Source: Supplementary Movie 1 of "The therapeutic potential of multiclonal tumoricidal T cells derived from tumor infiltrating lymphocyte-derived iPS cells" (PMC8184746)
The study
The authors take tumour-infiltrating T cells from human colorectal cancers, reprogram them into iPS cells, differentiate these back into CD8 T cells (TIL-iPS-T), and compare them with the original T cells in culture and in mice.

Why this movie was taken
Other assays used cancer spheroids dissociated into single cells; here the target is intact 3D spheroids. TIL-iPS-T of one clone (patient line C-T-10, Vβ4) are co-cultured 1:1 with cancer spheroids grown from the same patient's tumour, in medium with IL-2, IL-7 and IL-15. Single panel: a greyscale transmitted-light image overlaid with fluorescence. Green is GFP, carried by the cancer spheroids; red-orange is propidium iodide, which stains dead cells. The T cells carry no stated fluorescent label. Imaged for 24 h on a BioStation IM-Q; a date and timer are printed in small type at lower right. Frame interval and scale are not stated. No control without T cells is shown in this file.

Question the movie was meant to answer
What happens to intact 3D cancer spheroids, and to the surrounding cells, during co-culture with these T cells?

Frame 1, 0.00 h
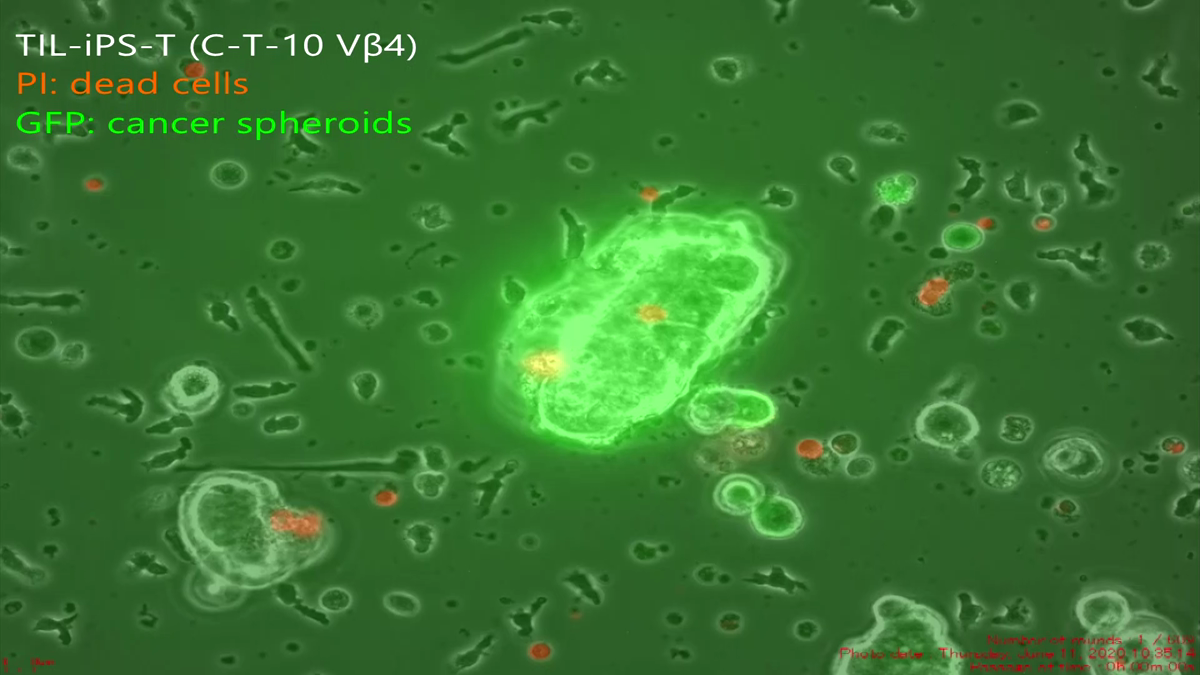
The system pairs a patient's colorectal cancer spheroids with CD8 T cells regenerated from that patient's own tumour-infiltrating lymphocytes. In a spheroid, carcinoma cells stay joined by junctions as a compact epithelial mass, so T cells must first work from its surface. In general, a CD8 T cell crawls until its receptor, here a single Vβ4 clone, recognises peptide on HLA class I. It then forms a synapse and releases perforin and granzymes. IL-2, IL-7 and IL-15 support T-cell survival and activity. The test is whether this killing works against intact tissue. Propidium iodide reports the end point, because it reaches nucleic acid only once the plasma membrane fails.

At the start, the large spheroid is largely intact: its GFP is strong and its border smooth and continuous, with only two PI-positive patches over it. The many small, elongated, irregular cells around it are probably the T cells, polarised as if migrating; a few already lie against its edge, but most are dispersed. Scattered PI-positive cells and a patch on a neighbouring cluster show some death already present, perhaps from handling. Several rounded clusters have little GFP, probably cancer cells with weak reporter expression, so dim GFP alone cannot mean death.

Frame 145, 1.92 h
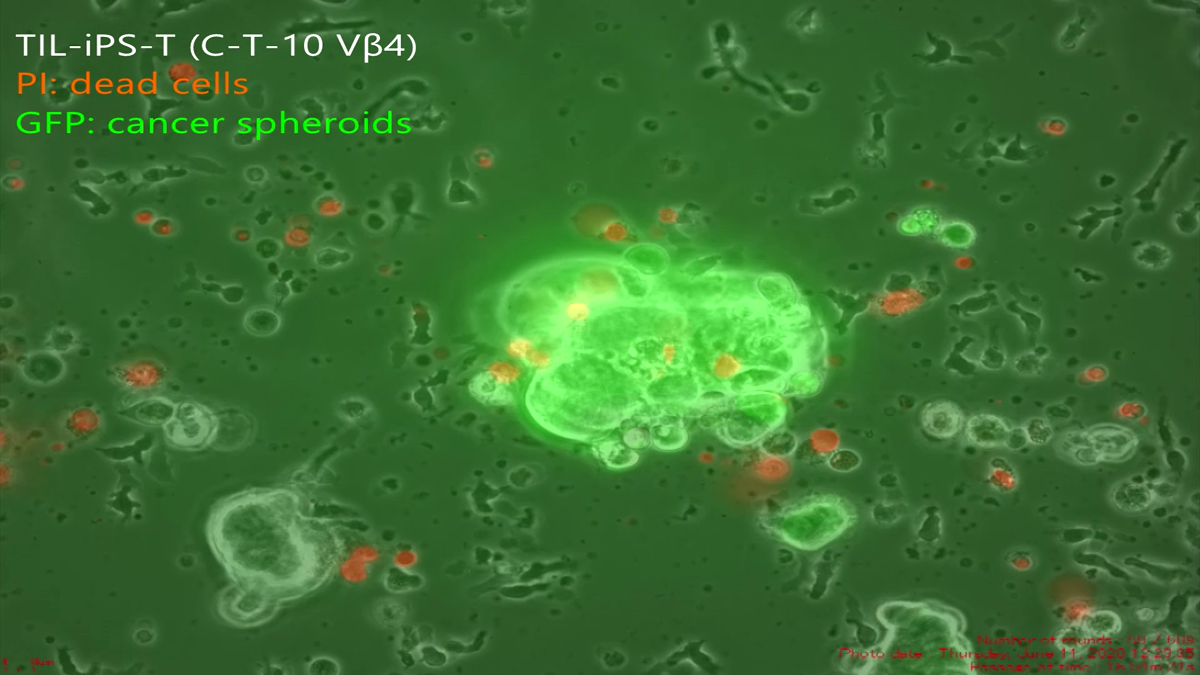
The large spheroid is losing its smooth epithelial surface while most of its cells still appear alive. Within the first hour, rounded bodies bulge from its lower and side margins. By now a row of them lines the lower rim and the whole mass has shifted and become lobed. Several carry GFP, so they are probably cancer cells rounding up as junctions loosen; GFP-poor ones could be attached T cells. Some of the reshaping may simply be the spheroid turning.

Death is rising but patchy: PI-positive spots over the spheroid increase from two to about six, while GFP stays strong, so most membranes still hold. Perforin and granzyme can kill within this time, but no synapse is resolved here, so T-cell killing remains an inference. More PI-positive cells also lie outside; these could be T cells, single cancer cells or drifting debris. Many presumed T cells remain elongated and change position, consistent with active searching. Below the spheroid, two GFP-positive bodies have joined into one cluster, so cancer cells there still adhere.

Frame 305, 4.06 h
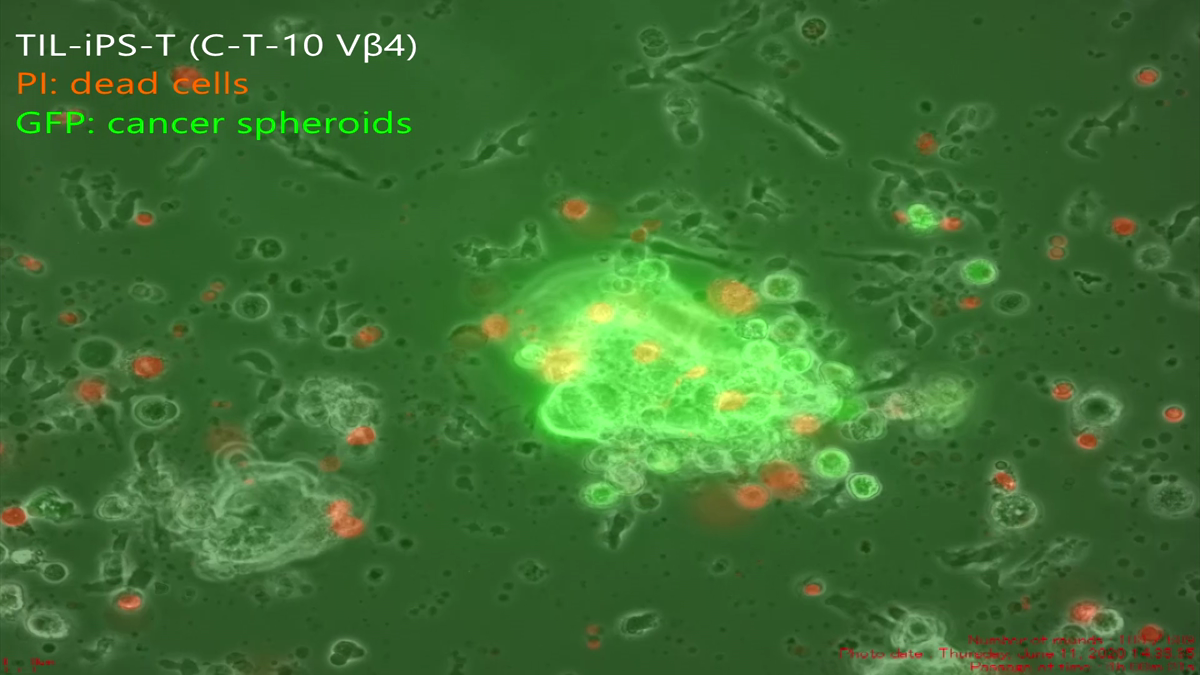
The cancer tissue is coming apart into single cells faster than it is dying. The cluster below the spheroid adheres only briefly: within about half an hour it splits into separate rounded cells, several still GFP-bright and PI-negative. The large spheroid then frays along its right and lower margins into a fringe of rounded cells, while its upper left keeps a smoother outline. The GFP-poor cluster holds its border until about 3.7 h, then loosens too, though focus may exaggerate this.

PI rises only modestly over the spheroid, from about 3% to 9% of the GFP-positive area, so junction loss and rounding precede membrane failure in many cells. This order would fit granzyme-triggered apoptosis, in which caspases cleave junction proteins such as E-cadherin, as shown in gastric epithelial cells (PMC5601725), and drive contraction while the membrane still excludes PI. T-cell cytokines, mechanical pulling or spontaneous shedding remain possible without a control. Elongated presumed T cells lie along the upper border, but contact alone does not show killing.

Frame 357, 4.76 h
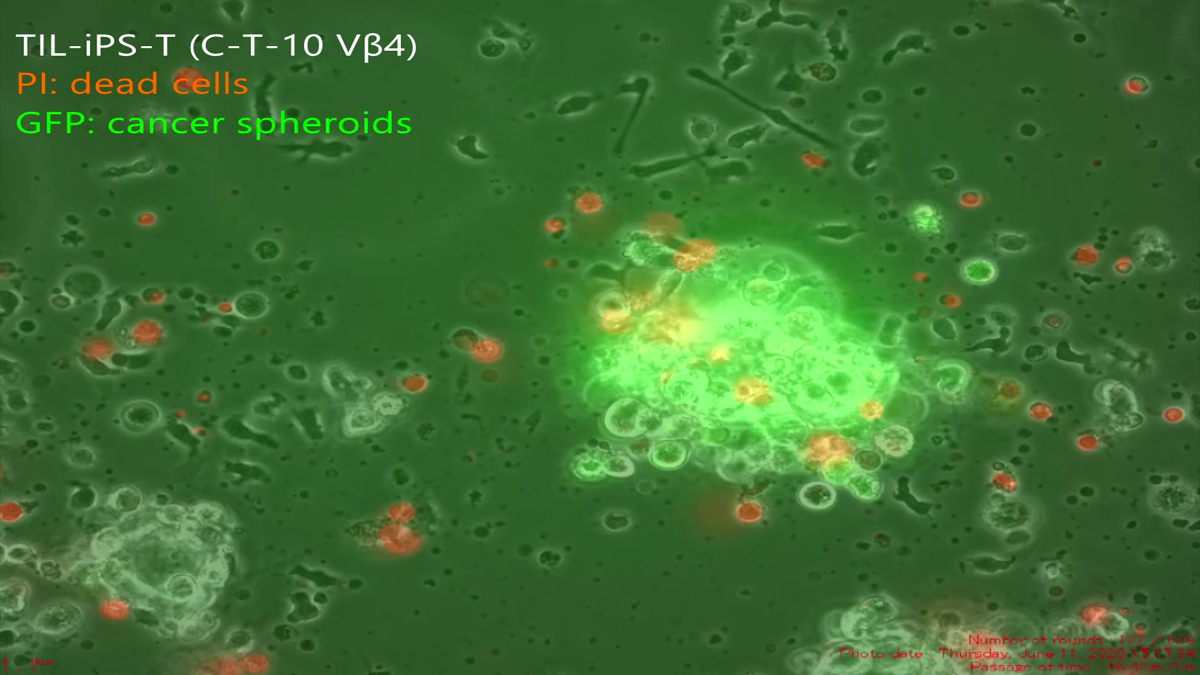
The spheroid is turning as it loosens, so its smooth epithelial face moves round rather than giving way. Until about 4.5 h the upper left keeps its continuous outline. From about 4.6 h this dome slides across the top, and by 4.76 h it covers the upper right, while loose cells and diffuse PI-positive patches come to lie at the upper left. A wall that moves as one unit suggests that its junctions still hold. Losing anchorage as other cells round up could let the mass roll; T-cell pulling or medium flow could too.

Death remains local: PI is concentrated in the upper-left group and a lower-right patch, while GFP stays strong elsewhere. At the lower right a PI-positive body overlaps a GFP-positive cell at about 4.3 h, then the two separate and the cell keeps its GFP, so overlap alone does not mean a cancer cell has died. Some rim cells look swollen and clear, perhaps early membrane damage, but they exclude PI. The GFP-poor cluster drifts away, leaving behind the PI-positive cells once at its edge, and now looks like a ball of rounded cells. Elongated presumed T cells still move nearby, but no killing contact is resolved.

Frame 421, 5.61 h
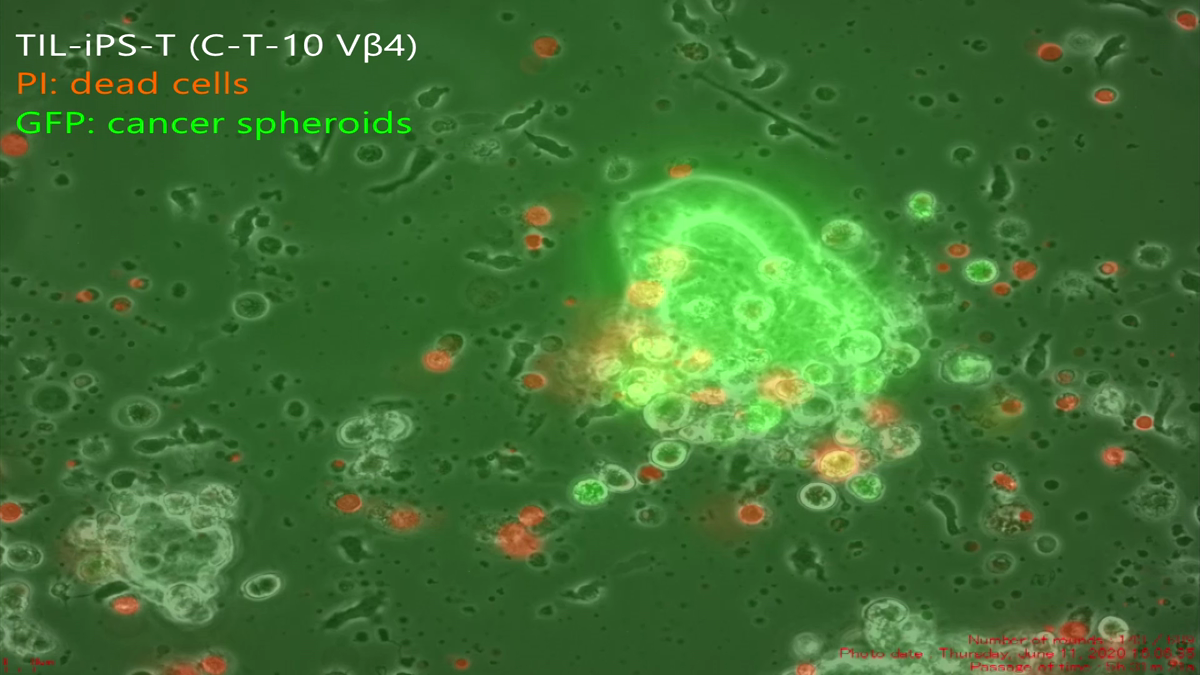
The large spheroid still has a coherent epithelial wall, which turning brings back to its upper side. The mass first flattens, then from about 5.0 h a smooth dome emerges at its upper left and enlarges until about 5.5 h. Its outer contour and bright inner band suggest a cohesive cell layer seen edge-on, perhaps around a lumen, as colorectal cancer spheroids often form. PI-positive cells on that flank shift with the dome while much of the lower fringe stays put, so rolling probably exposes this face. Swelling by fluid transport or unfolding could add to it.

Damage is therefore regional: shed, rounded cells crowd the lower side, while the dome's junctions appear to hold. PI concentrates along the left flank and lower rim, and the dome itself is largely PI-negative. At the lower right, the GFP-positive round cell regains strong PI overlap from about 4.8 h as it meets again the PI-positive body it had touched and left half an hour before, so stacking is more likely than membrane failure. Presumed T cells remain motile nearby, but no killing contact is resolved.

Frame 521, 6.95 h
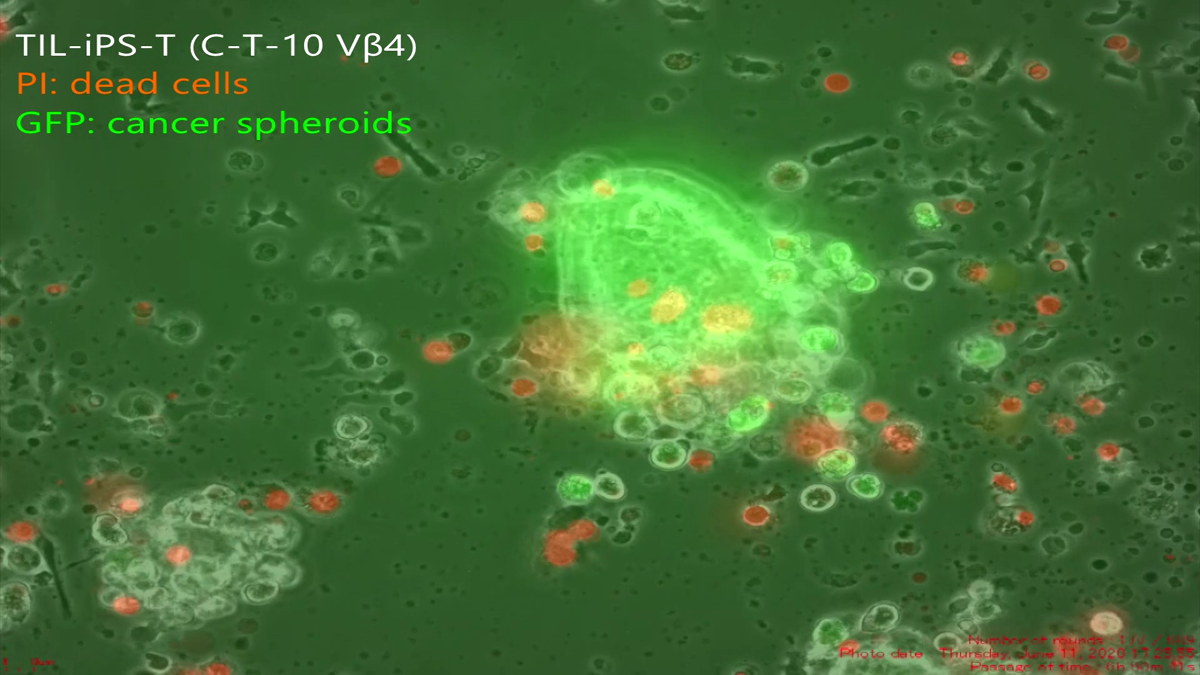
The large spheroid still keeps a cohesive epithelial wall while its periphery breaks up. From about 6.0 to 6.5 h a smooth layered contour also defines its lower right, but by 6.95 h the mass has shifted left and that side is a fringe of rounded, GFP-positive cells, while a layered wall now shows along the left. Rolling explains much of this, though continued shedding may contribute.

A large, clear, thin-walled bubble appears at the upper-left edge by 6.28 h, probably a blister of a damaged cell as water enters or cortical actin detaches. It would exclude PI regardless, having no nucleus.

The PI-positive cells now over the spheroid's middle lie close to where flank cells lay at 6.72 h, so the wall probably moved across them rather than new deaths spreading inward. The lower-right GFP–PI body separates from about 6.86 h into a GFP-positive cell and a PI-positive neighbour, which confirms overlap rather than death there. The GFP-poor cluster loosens into individually rounded cells, a few PI-positive. No killing contact is resolved.

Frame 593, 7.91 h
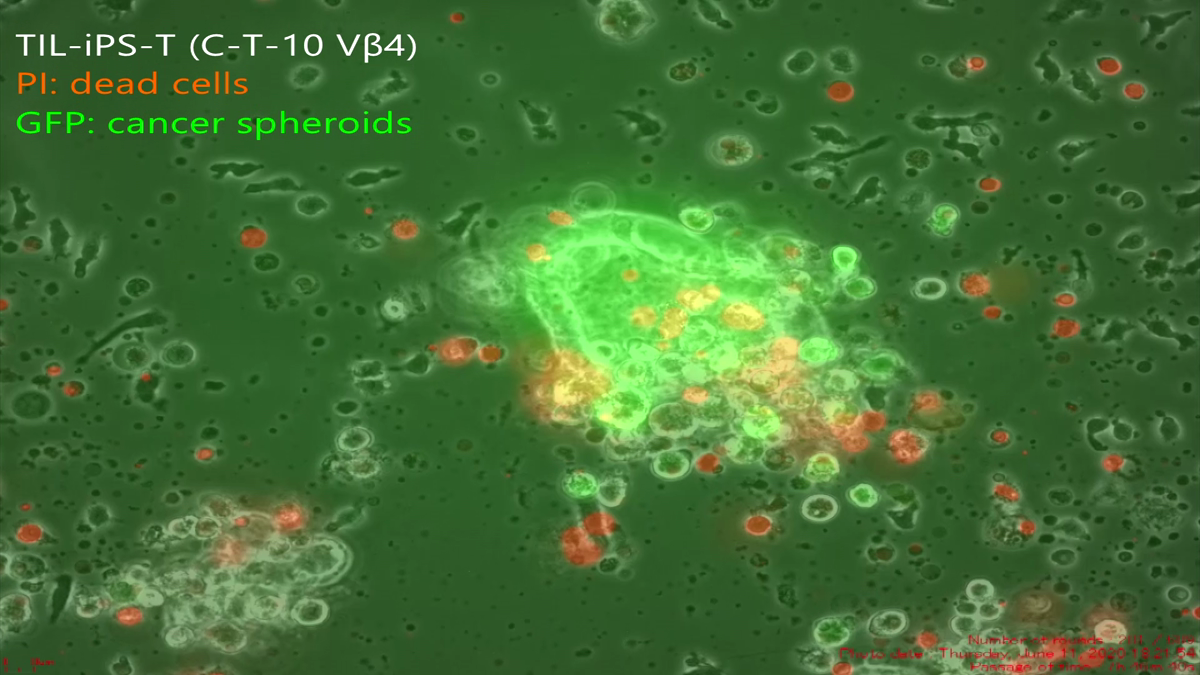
The large spheroid carries more dead cells while part of its epithelial wall still holds. PI overlaps about 20% of its GFP-positive area by the end, up from about 16% near 7.0 h. PI-positive cells over its middle keep nearly the same spacing, and between about 7.4 and 7.6 h additional ones appear among them, blurred at first and sharper within about ten minutes. That sharpening suggests that some are already dead cells turning into focus, although new deaths probably contribute. Whether they are cancer cells or T cells on the surface is unclear.

The dome sinks toward these PI-positive cells, while rounded cells spread along the lower right. Loss of cells or leakage from a lumen could shrink it; tilting could look similar. The left wall stays layered, but the upper-right contour becomes uneven, and a rounded, GFP-positive cell sits on that rim by 7.91 h, perhaps extruded. Presumed T cells pass close to this margin, yet no synapse is resolved. Persisting GFP shows that many cancer cells still retain their cytoplasm. The GFP-poor cluster also loses its compact outline.

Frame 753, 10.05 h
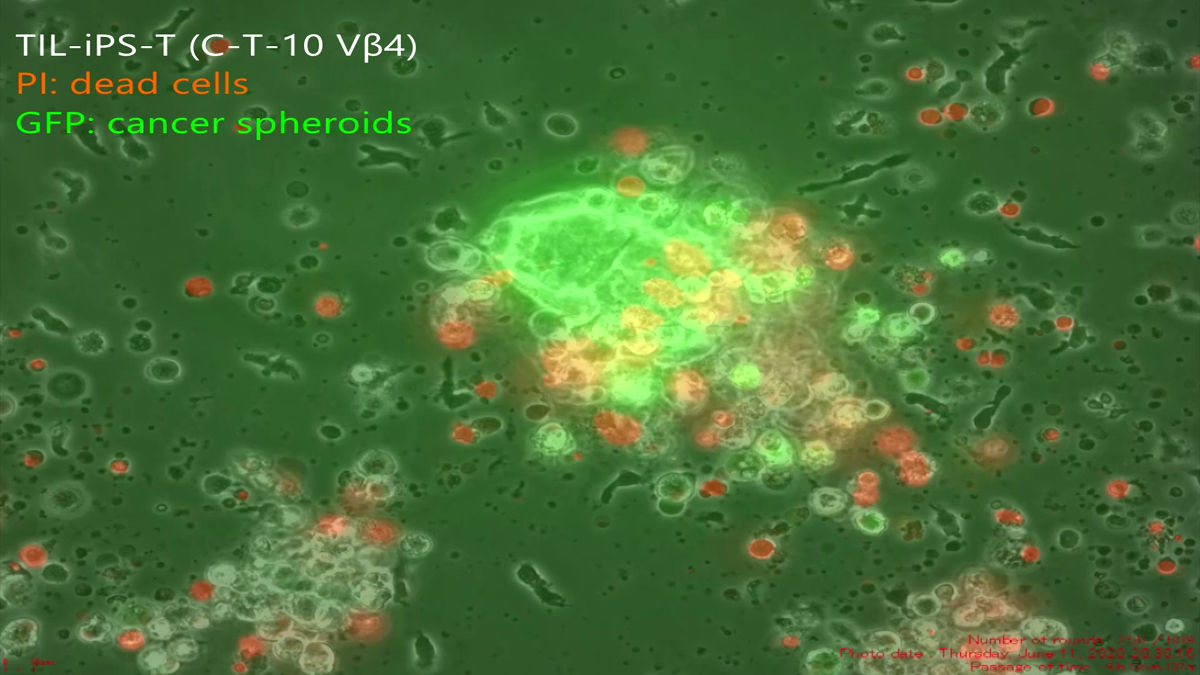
The large spheroid is separating into a compact epithelial remnant and a disordered, dying side. By 9.34-9.69 h the remnant has a nearly continuous, GFP-bright border, so the dome's earlier sinking was probably mostly tilting rather than collapse. The PI-positive cells once seen over the spheroid's middle now gather at the junction between these regions; they probably belong to the loosened tissue or lie on its surface. By 10.05 h they spread along that boundary, and the visible remnant is smaller, through erosion or further turning.

Many lower-right cells now look pale, with little GFP and diffuse PI overlap. This would fit membrane failure, which lets GFP leak out as PI enters, though some may be T cells or out of focus. Not all rim PI is new death: a PI-positive pair below the spheroid joins its lower edge by about 9 h. The GFP-poor cluster also gains PI-positive cells around its margin. Presumed T cells remain elongated and change position, but no killing contact is resolved.

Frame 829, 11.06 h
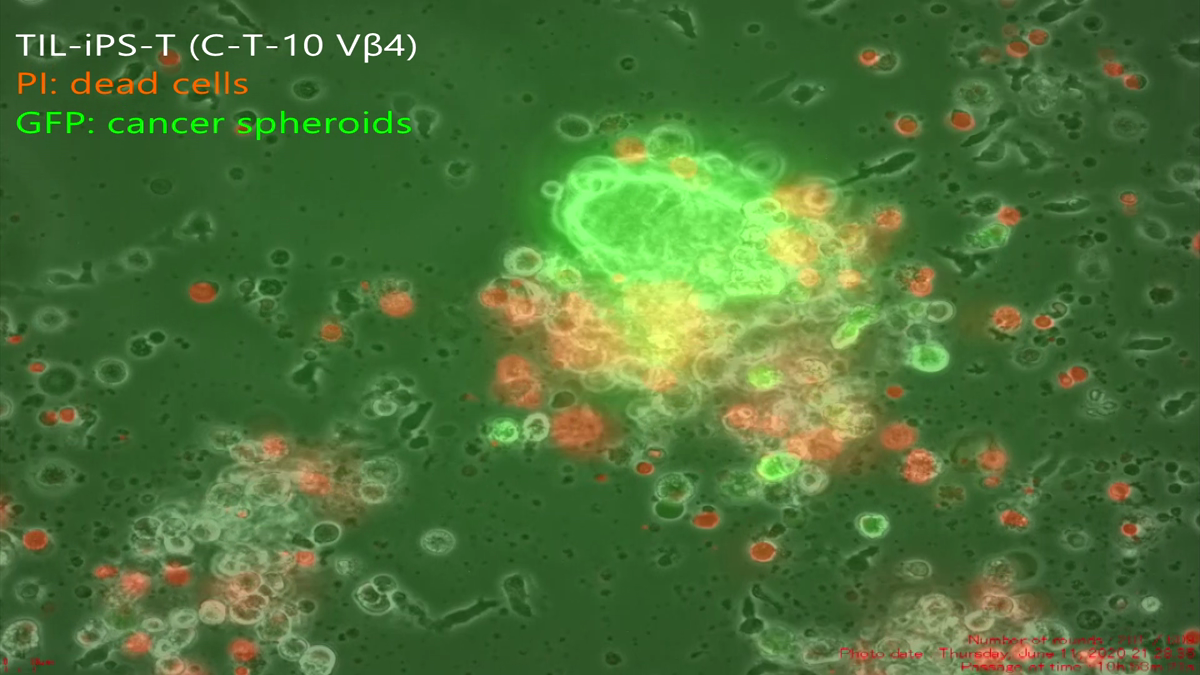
The large spheroid is sorting into a compact, mostly PI-negative epithelial remnant and a collar of dying, loosened tissue. PI-positive cells that lay over the remnant's right half are carried to its right edge by 10.9 h, and by 11.06 h its face is nearly clear of PI inside a smooth, GFP-bright oval border. This supports those dead cells lying on its surface or in loosened tissue, and suggests that the smaller remnant at 10.05 h was mainly turning, not erosion. Intact junctions could keep the remnant together as it rolls, while dead neighbours slip off.

Below it, a GFP-bright clump alternates between bright and dim from about 10.8 h. Between 10.94 and 10.98 h, within one imaging round of just over two minutes, a diffuse GFP–PI overlap then spreads across the junction. So sudden a change over many cells fits tilting or living cells stacked with dead ones better than membrane failure, in which cells would leak GFP one by one, though some leakage is possible. Rounded GFP-positive cells outside still exclude PI, so detachment and death remain separable. Elongated presumed T cells remain near the upper-right margin, but no killing contact is resolved.

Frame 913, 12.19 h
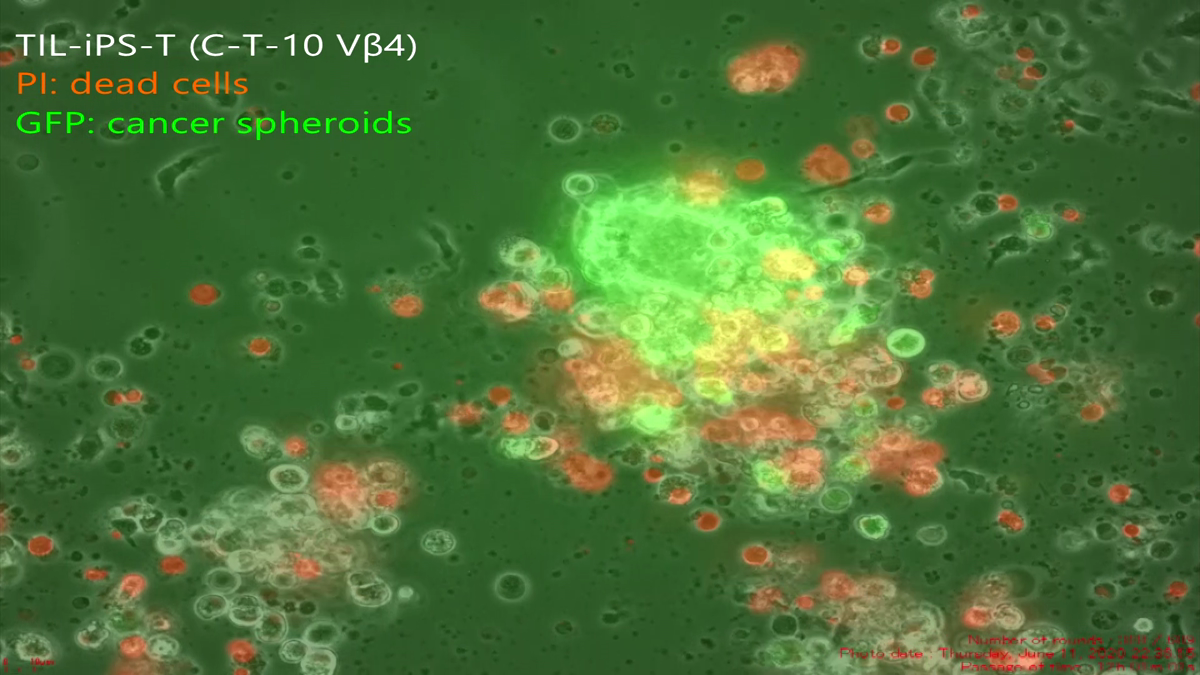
Loosened cells crowd the right side of the compact epithelial remnant, while its left wall persists. The whole border stays layered until about 11.8 h, then blurs into doubled contours around 11.9-12.0 h, as tilt or defocus would give. By 12.19 h the left wall is crisp again, but the upper and right contours are uneven, and rounded, GFP-positive cells cover much of the right half. The remnant may have shed them as junctions failed, or they may have rolled onto it from the collar.

A GFP-bright tongue emerges below the remnant from 11.25 h, where GFP and PI overlapped at 11.06 h, which supports stacking there. Some cancer cells in it clearly retain cytoplasm beside dead neighbours.

A PI-positive body at the upper-right margin moves off the remnant but stays nearby, suggesting that dead cells cling only loosely to its surface; another stays over its right side. The large PI-positive clump above drifted in already dead. An elongated presumed T cell lingers beside the separated body, but this contact follows PI entry and cannot show killing.

